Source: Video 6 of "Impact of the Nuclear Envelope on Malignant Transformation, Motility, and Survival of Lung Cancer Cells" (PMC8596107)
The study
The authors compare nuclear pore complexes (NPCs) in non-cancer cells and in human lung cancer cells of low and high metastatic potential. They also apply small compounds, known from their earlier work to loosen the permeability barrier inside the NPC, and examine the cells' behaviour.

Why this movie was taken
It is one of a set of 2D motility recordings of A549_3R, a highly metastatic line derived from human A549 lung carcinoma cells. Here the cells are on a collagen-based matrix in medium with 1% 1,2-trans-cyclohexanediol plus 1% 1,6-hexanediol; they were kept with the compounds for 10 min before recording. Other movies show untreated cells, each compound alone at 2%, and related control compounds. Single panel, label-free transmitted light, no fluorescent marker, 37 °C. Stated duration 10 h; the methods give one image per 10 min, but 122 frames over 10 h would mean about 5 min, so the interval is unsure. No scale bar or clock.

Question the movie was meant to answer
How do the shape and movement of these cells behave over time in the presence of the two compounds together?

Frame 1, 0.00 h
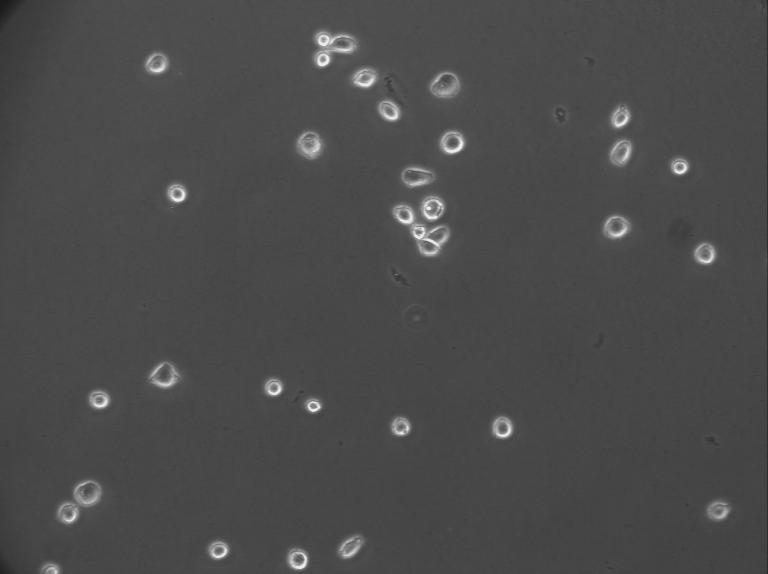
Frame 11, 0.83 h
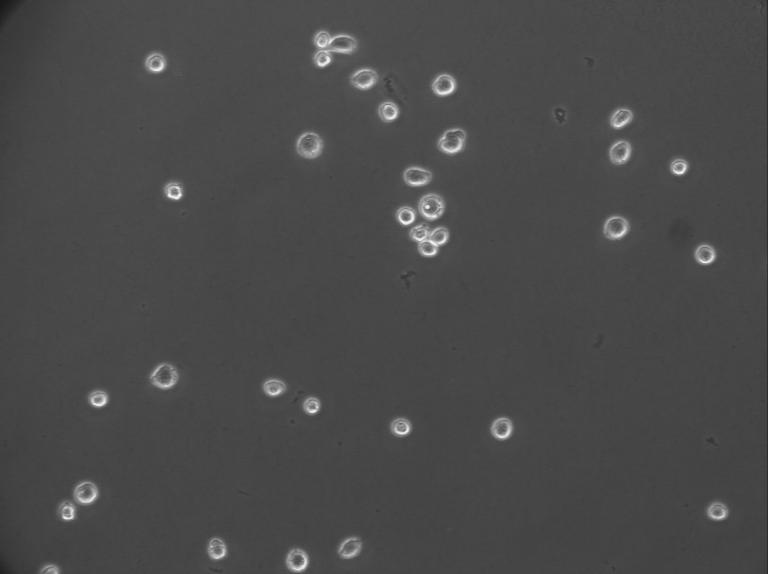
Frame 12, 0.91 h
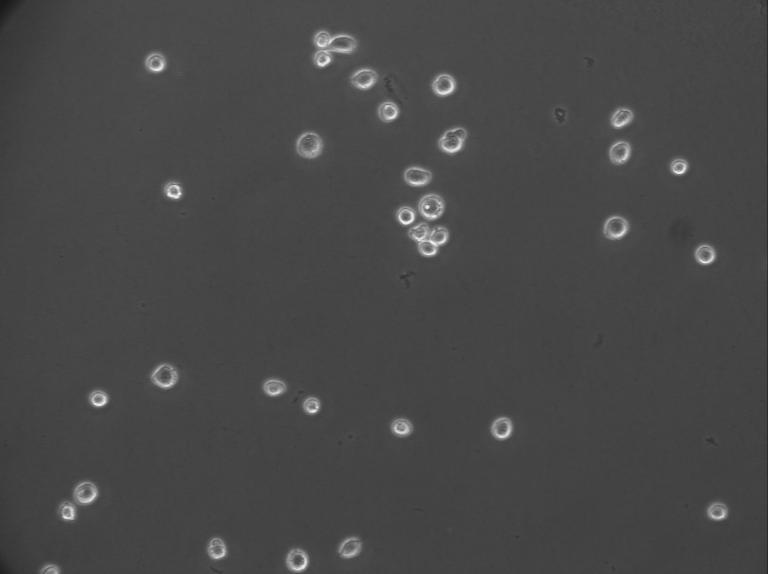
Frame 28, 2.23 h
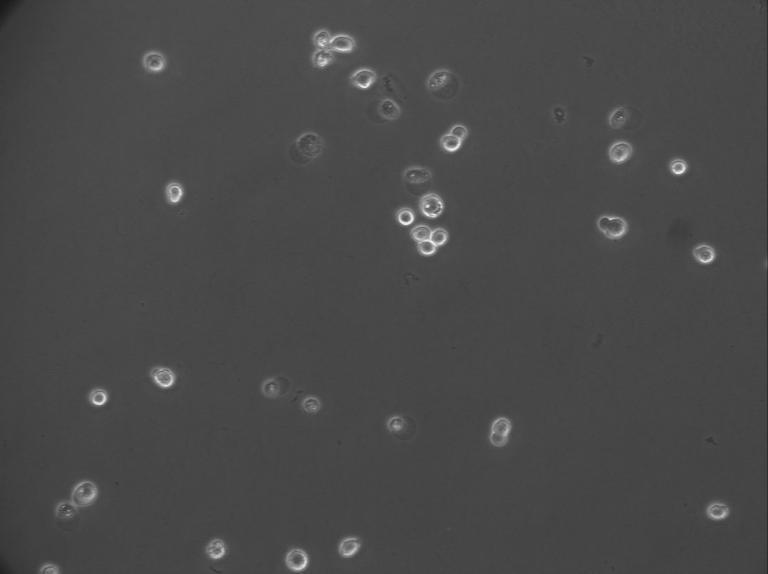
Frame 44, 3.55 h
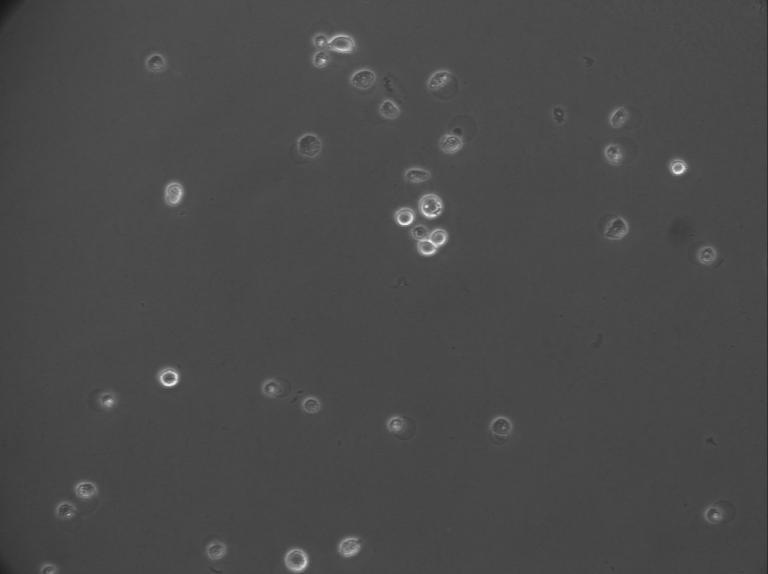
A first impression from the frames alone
Lysed remnants seem to keep the elongated shape the cell had before it rounded or bulged. Seen: the cell above the cluster starts as a horizontal oval and becomes short and triangular with a downward bulge by about frames 18 to 25. After lysis (frame 28 onward) it leaves a flat horizontal remnant much like its opening outline. The upper of the two right-hand ovals also leaves a remnant tilted like the starting cell, and the large cell right of the upper group leaves a tilted oval, not a disc. Inference: rounding may be partly an outer event, with membrane and fluid ballooning away from a nuclear and cytoskeletal core that stays elongated and anchored. That would weaken the reading that adhesion and shape control were fully lost before lysis. Alternatively, the remnant is simply an elongated nucleus.

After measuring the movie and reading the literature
Burst cells often keep their starting direction
In one movie of drug-treated lung cancer cells, 7 of the 9 dying cells that began slightly stretched left a remnant pointing within 20 degrees of the starting direction, but only 1 of 6 did so in the one other movie where cells burst, so the pattern is unreplicated and its cause untested.

The main result did not replicate. In the only other movie I could test, 2% 1,6-hexanediol, 1 of 6 elongated starters left a remnant along its opening axis. Labelled nucleus, cytoskeleton and membrane, blinded outlines and replicate movies are all needed and none is available.

Most cells in this movie end by lysing. They lose their bright phase-contrast rim within a frame or two and leave a dim, dense remnant, often beside a thin round membrane bag. The file is 61 unique frames followed by a darker replay, so the 25 timed lysis events run from about 3.3 to 9.7 h.

The first reader noticed remnants that keep the opening elongation. The cell above the cluster shows this plainly: it bulges downward, lyses, and a horizontal core remains. The large upper cell becomes a ring, then reveals a crescent on its first axis, though not its first outline. The upper right oval matches but never rounded. The lower right oval does not match in outline.

Among 21 isolated dying cells, 7 of 9 elongated starters left ghosts within 20 degrees of the opening axis, against 3 of 9 for the pre-lysis axis; 6 of the 7 that lost their axis regained it (middle threshold). Removing any cell, or the three most striking, leaves the correlation. But elongation is slight, outlining was not blind, stricter outlines lose the effect, and footprint overlap does not support anchoring.

One-sided ballooning could by itself leave a crosswise crescent. My first measure of this was circular. An independent measure finds a modest effect here and none in the other movie, and opening shape keeps most of the weight. Incomplete rounding explains two or three cells.

What is seen is a dense core beside a round membrane, usually on the starting axis, in this movie. That ballooning hid the axis is my favoured inference; that the core is nuclear or cytoskeletal, or anchored, is untested.

The paper reports rounding and loss of movement (Figures 4 and 5); I found no lysis or remnant shape in text or supplement passages. Its death assays stop at 1 h, and its '10 h' panel looks by eye like about frames 5-8. Ballooning necrosis of A549 cells (PMC3083409) and lysis-resistant cytoskeletons (PMC8360650) are known. The axis match in one movie is all that is left as new.

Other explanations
1. Bleb geometry alone (a one-sided balloon leaves a crosswise crescent). First measure, from centroid shift, gave S 0.46-0.51 in S6 and 0.33-0.53 in S4, but it is circular because it uses the ghost outline's centroid. Measured instead from the dark bleb area outside the ghost: S6 0.33-0.38 (P 0.036, 0.020, 0.013; 15 cells), S4 -0.20 to -0.03, not significant (13 cells); bleb versus opening axis not significant in either. So a modest contributor in S6; the apparent S4 repeat is withdrawn. Probability it explains most: 0.25.
2. Remnant is simply an elongated nucleus. No label, cannot be tested here; 0.4, compatible with the main account. 1,6-HD condenses chromatin (PMC7898662), so a stiff nucleus is plausible.
3. Incomplete rounding: opening vs pre-lysis S 0.41-0.45 overall, 0.48-0.66 in elongated openers; 2-3 of 9-10 elongated openers did not lose half their axis. 0.3 as a major part.
4. Halo or threshold artefact: threshold dependence is real and scoring was unblinded, but the cell above the cluster and the large cell are visible by eye. 0.2.

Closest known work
Nearest opened: PMC3083409, Irvalec on A549 and HeLa, phase-contrast video: swelling, blebs, giant vesicles, necrosis. Same: ballooning necrosis in A549. Differs: another drug, minutes not hours, no remnant-axis measurement in the passages read.
PMC8360650 (opened): detergent-made 'ghost' keratinocytes keep keratin and actin networks. Differs: deliberate extraction, no before/after shape test in passages read.
PMC7898662 (opened): 1,6-HD immobilises and condenses chromatin. Differs: no lysis remnants in passages read.
PMC10657445, PMC10376917: abstracts only, not opened.
Left as new: the before/after axis match in one movie, unreplicated.

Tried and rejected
Rim-following outlines at 0.45 and 0.6 and convex hulls at 0.45-0.65: effect weak or absent; set aside because outlines fragment (seen at 0.55). Overlap as an anchoring test: opening-ghost IoU 0.73-0.77, pre-lysis-ghost 0.73-0.81, no support for anchoring. Centroid-shift bleb direction: circular, replaced. Second half of the file as a repeat: a spliced replay. Excluded: cells s and w, touching clusters.

